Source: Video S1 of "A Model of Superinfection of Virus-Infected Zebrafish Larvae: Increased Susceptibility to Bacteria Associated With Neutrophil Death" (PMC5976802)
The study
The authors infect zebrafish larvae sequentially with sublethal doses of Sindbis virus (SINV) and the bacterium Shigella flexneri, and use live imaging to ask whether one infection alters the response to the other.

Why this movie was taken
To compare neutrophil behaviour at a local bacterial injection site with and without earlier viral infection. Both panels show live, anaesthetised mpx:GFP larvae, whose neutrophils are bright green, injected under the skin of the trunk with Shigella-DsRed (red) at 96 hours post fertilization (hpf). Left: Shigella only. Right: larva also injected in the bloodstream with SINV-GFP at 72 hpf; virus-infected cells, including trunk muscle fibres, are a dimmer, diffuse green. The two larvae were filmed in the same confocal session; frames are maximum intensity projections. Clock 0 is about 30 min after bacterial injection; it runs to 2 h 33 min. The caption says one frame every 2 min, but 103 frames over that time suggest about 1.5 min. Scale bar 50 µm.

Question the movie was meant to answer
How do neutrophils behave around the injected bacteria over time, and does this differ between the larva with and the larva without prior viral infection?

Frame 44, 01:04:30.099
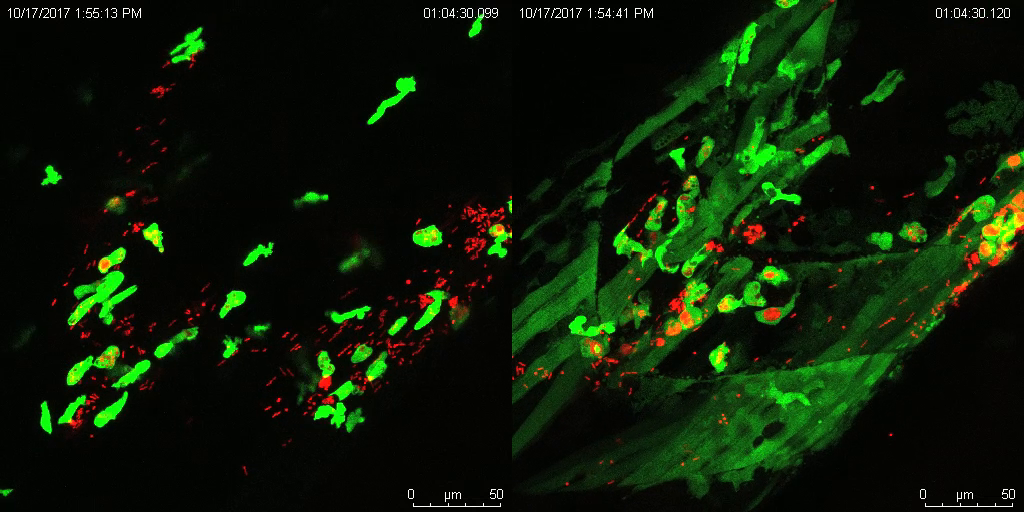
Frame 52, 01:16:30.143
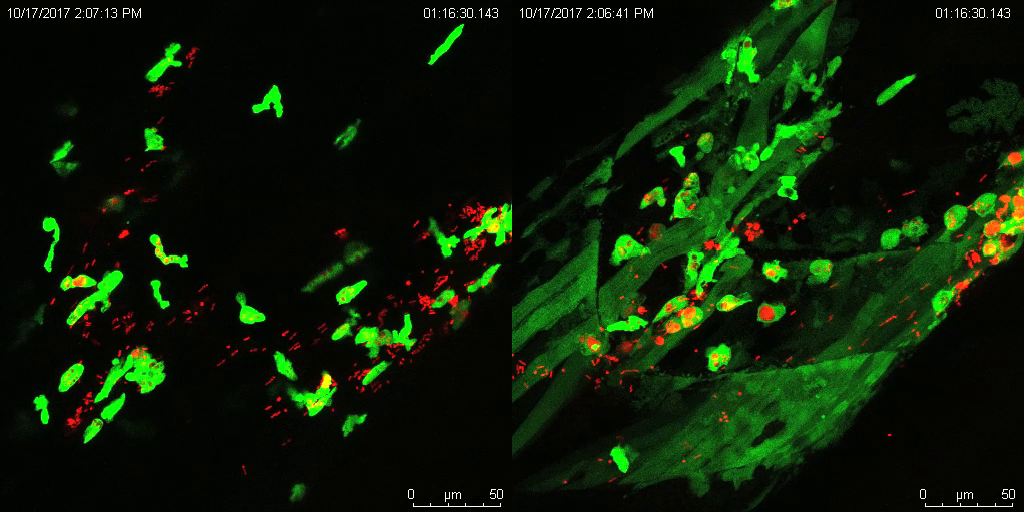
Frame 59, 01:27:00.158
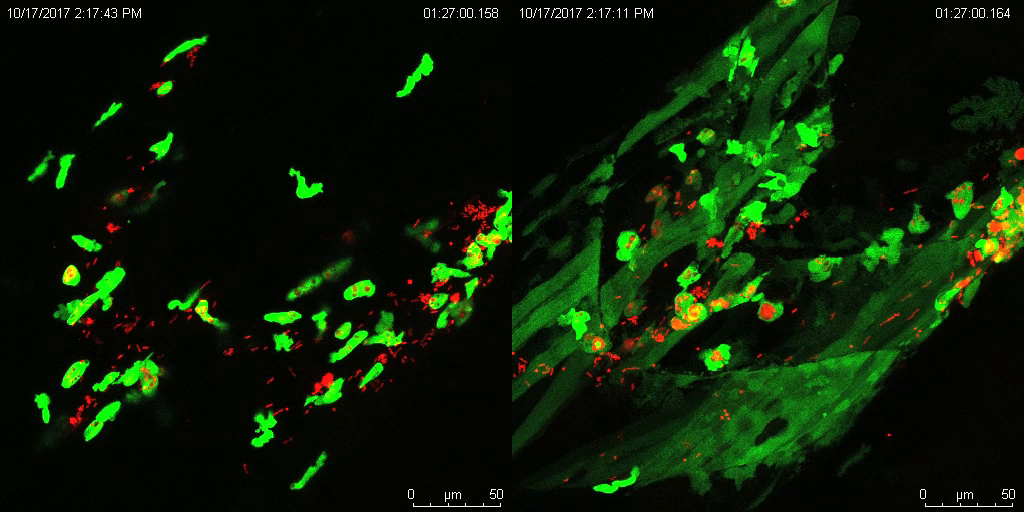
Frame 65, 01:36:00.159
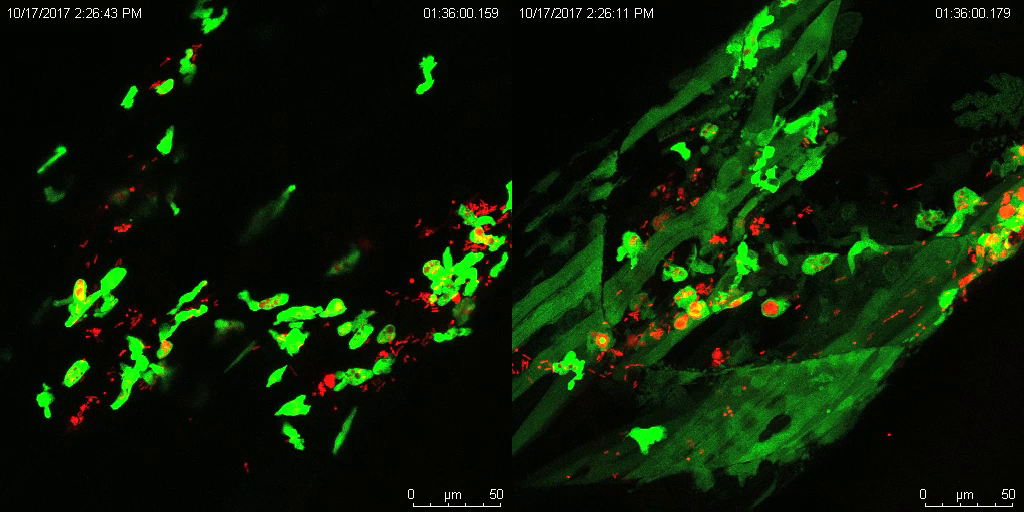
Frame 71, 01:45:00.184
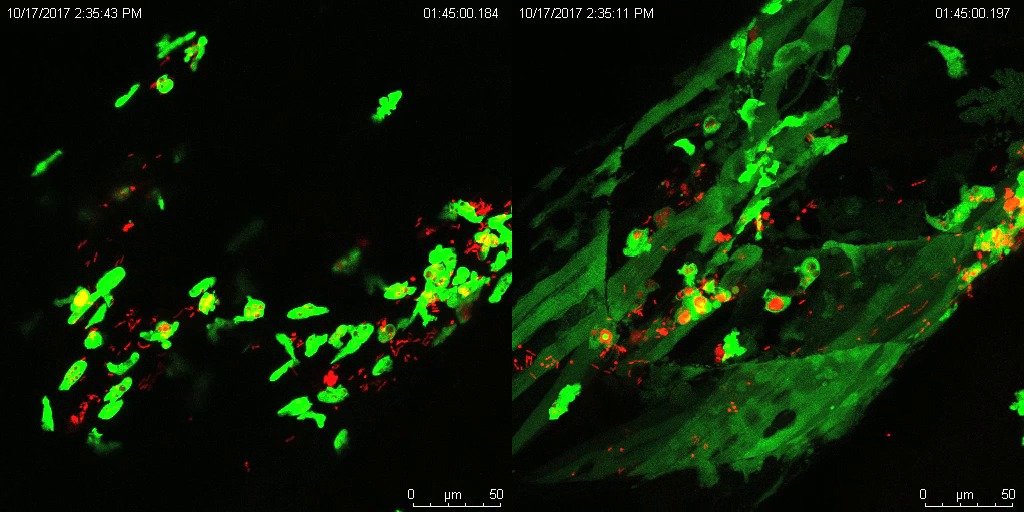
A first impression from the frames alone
Loaded, stationary phagocytes repeatedly lose GFP in place and leave their DsRed cargo, while the neutrophil population falls after an initial rise. Seen in frames and recorded in the notes: rounded DsRed-loaded cells lose GFP while their cargo stays, at about 50-58, 84-87, 91-94 and 142-148 min. Bright neutrophil area first nearly doubles and then ends slightly below its start. Established knowledge: virulent Shigella can kill phagocytes. Inference: SINV may lower the threshold for cargo-induced death, so the defect would be in survival after uptake and not in recruitment. One larva per condition and SINV-GFP background leave the cause open.

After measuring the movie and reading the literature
Bacteria-filled neutrophils die in virus-infected fish
In a zebrafish larva already carrying a virus, at least seven green cells that had taken up Shigella abruptly lost their green dye and left the red bacteria behind, which the paper itself reports and counts as neutrophil death.

First, what could not be tested: this is one larva per condition, filmed as a projection, without a death dye, a macrophage marker or cargo-matched cells. The cause and the type of death are therefore inferred.

The observation is real. In the larva given virus and then Shigella, I count seven clear cases, and one partial case, in which a cell loaded with red bacteria loses its green cytosol and leaves the bacteria in place. In the clearest, green area goes from 411 to 235 to 6 pixels in frames 62-64 while red stays at about 150, with a dim ghost at the middle frame. The upper group of three goes dark at frames 58-60. A further one, missed by the first reader, goes at frames 89-91. The reader's 142-148 min event is the partial one.

Ordinary artefacts do not explain this. A fibre and a nearby unloaded cell hold their green in the same frames, and the drift of about 24 pixels is slow. A detector fires equally in both panels, 28 sites and 27, because walking cells trigger it. After viewing all 28 control sites I found no clear in-place loss, against 7 of 27 on the right. Video S2, also co-infected, shows at least four. Bright area rises 1.9-fold and ends at 0.85 of its start; exits and drift may add to that fall.

The best explanation is lytic-type death after uptake. Some measurements cut against a simple cargo rule: one cell held a large load for a long time, several loaded cells were still green at the end, and one poorly loaded cell seems to fragment. Some dim cells could be macrophages, which the authors say can die at this dose without virus. "Survival and not recruitment" is not supported, since the control rises 2.3-fold and the authors find both impaired.

The source paper reports the core finding. The caption of this movie says some neutrophils died upon engulfing bacteria; Fig 4E and 4F show and count them, about nine per co-infected larva (n=6) against almost none (n=4); Fig 4D shows the small rise and fall. Fig 3 shows fewer neutrophils body-wide. Shigella-linked neutrophil death was also known in septin-depleted larvae (PMC5507465).

What remains is one cluster: three neighbours lost within two frames. Chance gives this in 0.3% to 7% of simulations depending on the window, and it was chosen after the fact. It is a lead, not a finding.

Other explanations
1. Cells leaving or moving out of depth (5% for the clear events). For: projection, drift, and 20 of 27 right-panel detector sites are not clear deaths. Against: cargo and bystanders stay sharp and ghosts remain. It may contribute to the late fall in total green area.
2. Bleaching or detector change (<1%). Against: fibre and wedge cell hold in the same frames.
3. Some dim, round, heavily loaded cells (A, E) are macrophages carrying GFP (about 15%). For: dimmer than motile neutrophils; the authors state that some Shigella-infected macrophages already die at this low dose without virus, which would make such events ordinary. Against: the authors state SINV does not infect macrophages, so virus-made GFP is an unlikely source; D and the C cells look neutrophil-bright.
4. GFP quenched in a living, acidifying cell (3%). Against: whole-cell loss with ghost and shape change.
5. Death not tied to cargo. Near (775,165), frames 78-103, a bright cell with little red seems to break into beads, so cargo is not shown to be necessary.

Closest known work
Nearest: PMC5976802 (opened, source): same movie, same deaths, counted with controls. Left as new: only the timing of the loss and the three-neighbour cluster.
PMC5507465 (opened at passages): Shigella causes neutrophil death in Sept15-depleted zebrafish larvae, with rescue by anakinra. Same: Shigella-associated neutrophil death in a weakened host, live imaging. Differs: septin loss instead of virus.
PMC8298094 (opened at passages): pioneer neutrophils at zebrafish wounds become rounded and still, and fragments are violently released within swarms. Same: stationary cells before release. Differs: sterile wound.
PMC10980821 (abstract opening only): NET release spreads between crowded neutrophils in vitro; relevant to the cluster.
PMC3764221 (abstract opening only): Shigella-phagocyte interactions in zebrafish.

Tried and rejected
Automatic detector alone: equal counts in both panels (28 and 27); useful only with viewing. Crowded right-edge sites in both panels were too dense to judge, so deaths there could be missed in either larva. Event E's first ROI was misplaced, corrected in a check. The wedge-cell control was misplaced, corrected in a check. Object G (609,330) loses red at frame 96 with some green left, the reverse of the claim; not counted. A red-filled cell near (996,157), frames 51-56, is ambiguous; not counted. Video S2 row 6 is ambiguous. Short literature searches showed no report of synchronous death of Shigella-loaded neutrophils; that is weak evidence of absence.

